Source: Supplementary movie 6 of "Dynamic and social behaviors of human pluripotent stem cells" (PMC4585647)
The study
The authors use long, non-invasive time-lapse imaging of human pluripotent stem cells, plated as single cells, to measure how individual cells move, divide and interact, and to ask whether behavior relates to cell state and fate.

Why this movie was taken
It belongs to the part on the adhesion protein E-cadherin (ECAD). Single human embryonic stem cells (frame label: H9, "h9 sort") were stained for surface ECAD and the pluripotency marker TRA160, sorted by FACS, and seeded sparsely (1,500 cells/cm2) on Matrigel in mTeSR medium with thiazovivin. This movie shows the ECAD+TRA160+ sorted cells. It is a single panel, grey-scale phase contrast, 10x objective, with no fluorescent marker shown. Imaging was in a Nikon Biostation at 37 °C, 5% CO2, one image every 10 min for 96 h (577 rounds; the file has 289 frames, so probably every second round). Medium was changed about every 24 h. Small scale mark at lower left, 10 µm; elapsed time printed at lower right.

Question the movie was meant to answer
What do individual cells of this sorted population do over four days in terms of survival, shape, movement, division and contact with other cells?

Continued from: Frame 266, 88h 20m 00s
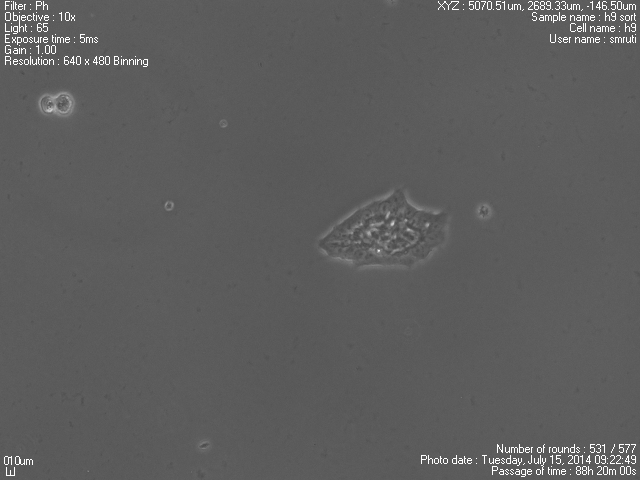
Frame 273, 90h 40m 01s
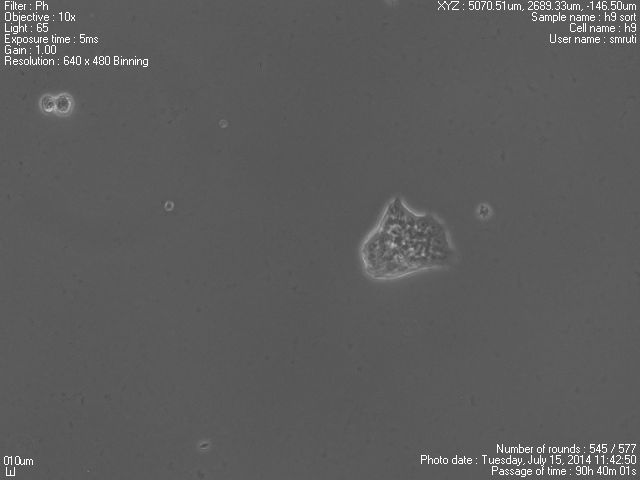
The sister island now contracts on one side only, unlike its earlier whole-island roundings. Until 89h 20m it stays flat, with its pointed end anchored and small corners shifting along the opposite ragged margin. By 90h the point has shortened and the adjoining lower flank is lobed. Within 20 minutes that side pulls in sharply and its folded edge brightens, so it has probably thickened. By 90h 40m it has smoothed into a rounded flank, while the upper and far corners still hold.

Local loss of Matrigel anchors under actomyosin tension probably explains this. The far margin barely advances, so retraction accounts for most of the shift and my suggestion of a new leading side gains little support. One cell contracting within a multicellular island could look the same, but no boundary shows. The central ring also disappears as granules approach the rim, so it was a transient arrangement that says little about cell number.

The edge cells remain inert, consistent with death.

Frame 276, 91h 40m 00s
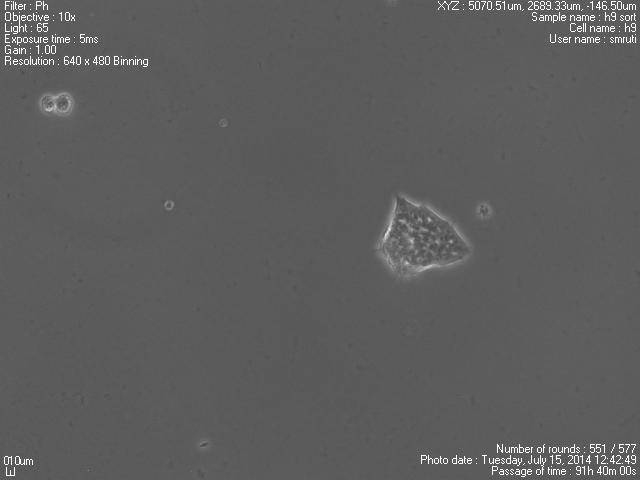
The sister island now moves as a unit, with its rear pulling in while the opposite end extends, so my earlier doubt about a leading side there looks too strong. At 91h the retracting flank crumples into a knobbly fold, and over the next 20 minutes it pulls in quickly and smooths into a taut, bright edge. The far corner advances more steadily, changing from a blunt, low margin to a sharp point by 91h 40m. The upper corner stays nearly fixed, probably as a Matrigel anchor about which the mass shifts. Actin-driven extension in front with actomyosin retraction behind would explain this, although tension could also sharpen the front point.

By 91h 40m a thin, finely textured skirt with short spikes lies outside the bright rear edge. It could be fresh ruffles regripping the matrix, or retraction fibres left as the thicker body withdraws. Granules fill the island, and no boundary or division is resolved. The edge cells and unspread bodies remain inert.

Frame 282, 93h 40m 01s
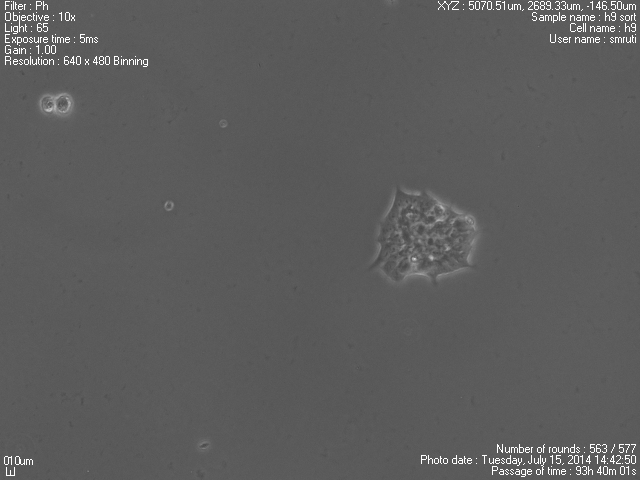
The sister island stops shifting in one direction and respreads almost all round, then captures the granular body it left alone earlier. By 92h its pointed front is blunt, and by 92h20m the contracted rear has pushed a corner back out. The textured skirt there was therefore more likely fresh ruffles than retraction fibres, and the front-rear polarity was brief. From 92h40m new corners form on several sides, with concave edges between them, probably as actin protrusions gain Matrigel anchors and tension bows the margin.

A corner reaches the body at 93h20m, drawing it slightly inward; by 93h40m only a bright granular patch remains at that corner. The island has probably bound this likely dead cell and pulled it in by actin-driven retraction. Phase contrast cannot separate engulfment from carriage on top.

As the island flattens, several round, dark-centred outlines show inside, perhaps nuclei or vacuoles, still without boundaries. The edge cells remain inert.

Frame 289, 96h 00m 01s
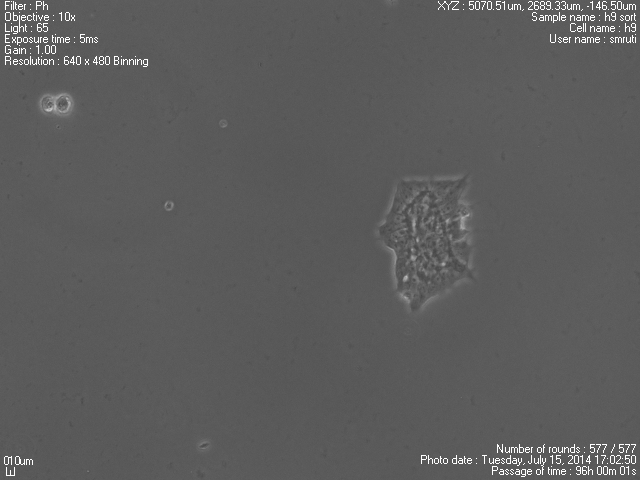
The island ends the four days alive, spreading first and then stretching along one axis. By 94h it sends a thin process out from its upper edge, and over the next 40 minutes the margin fills in beneath it, probably as actin protrusions gain Matrigel anchors. By 95h 20m a long lower process has formed and one flank is sharply notched. The process then shortens to a blunt point, and by 96h the opposite flank bows inward too, so some anchors are probably failing under tension while the end corners hold.

As the sheet flattens, many small round outlines with dark spots appear, especially near its margins, probably nuclei with nucleoli, and fine seams separate some of the marginal cells. The island covers about four times its area at 44h 40m, so it is a colony grown mainly by repeated division, with the cells too heaped in the middle to count. Sustained cohesion fits E-cadherin adhesion without proving it.

The captured body stays recognisable as a dark-cored, bright granule on the island's margin to the end and moves inward only with that margin. It is held at the edge, and nothing shows it being taken deep into a cell. The rounded edge cells remain inert, so in this field survival is confined to the island.

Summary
Single H9 cells must grip Matrigel through integrins until neighbours offer E-cadherin contacts, while thiazovivin restrains the ROCK-driven contraction that kills isolated cells. Most bodies in this field never spread, and about eight were lost at 46h, probably in a medium change. The one cell flat at 0h became a sphere at 10h and was two cells on a thin bridge at 10h 40m. These sisters parted at 22h 20m, touched again at 28h 20m and then stayed together. One probably divided at 31h 20m-31h 40m, and by 42h 20m pale seams separated at least three nucleated cells. Their island contracted at 46h, when the solitary incoming cell did too, then in short blebbing cycles at 47h 40m, 48h 20m and 49h 20m, and as a smooth or lobed mass at 51h and 64h 40m, respreading each time. Nucleus-like outlines rose to at least five by 58h, about eight by 63h 20m and a dozen or more by 84h, so one founder grew into a small colony about four times its 44h 40m area. It moved by exchanging anchored corners, probably through actin protrusion at some edges and actomyosin retraction at others. The incoming cell, which entered by 30h, very probably divided at 56-57h. Its daughters rounded one after the other, blebbed violently at 75h and 79h 40m, and were probably dead by about 87h.

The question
The movie answers much of it for this field. Survival is uneven: most cells fail to attach (0h against 44h 40m), one lineage propagates for four days (96h), and another divides and then dies (84h 20m). Shape and movement are clear: attached cells switch between spindle, star and compact forms, crawl modest distances and change direction (44h 40m, 58h 40m). Contact is partly answered: sisters separate, rejoin and form a cohesive island. The first division is resolved; the incoming cell's is well supported; later ones in the island are inferred from nuclei, seams and growth because the cells pile up when they round. E-cadherin itself is not reported. The paper's low-density hESC movie, whose legend mentions no sort, also shows many bodies that never spread and a few cohesive, many-cornered islands, so these behaviours cannot be credited to the ECAD sort from this field.

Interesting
First, the sisters rejoined six hours after parting (22h 20m-28h 20m), having been under 100 µm apart. Isolated H9 cells on Matrigel move as a random walk, and interactions become important closer than about 150 µm [PMC5428844], so either attraction or chance re-encounter is possible. The event is clear, the cause unknown. Tracking many sister and non-sister pairs against random-walk models, with and without E-cadherin blockade, would test it.

Second, the whole multicellular island contracted and recovered repeatedly, from 47h 40m to 51h and at 64h 40m, without the other spread cells following. Mechanical or gap-junction coupling, or synchronous mitosis among close relatives, could explain this; the rise in nuclei around 51h makes mitosis a plausible part of it. The contractions are certain, the mechanism is not. Nuclear and membrane reporters with calcium and myosin imaging, plus gap-junction or ROCK inhibitors, would separate these.

Third, the island drew in an unspread, probably dead body at 93h 20m-93h 40m, after nearly reaching it at 85h 40m without taking it, and still held it at its margin at 96h. Stem cells might clear dead neighbours, or merely carry them. Capture is clear, engulfment speculative. pH-sensitive labelled apoptotic cells and confocal sections, with phosphatidylserine blocked, would test it.

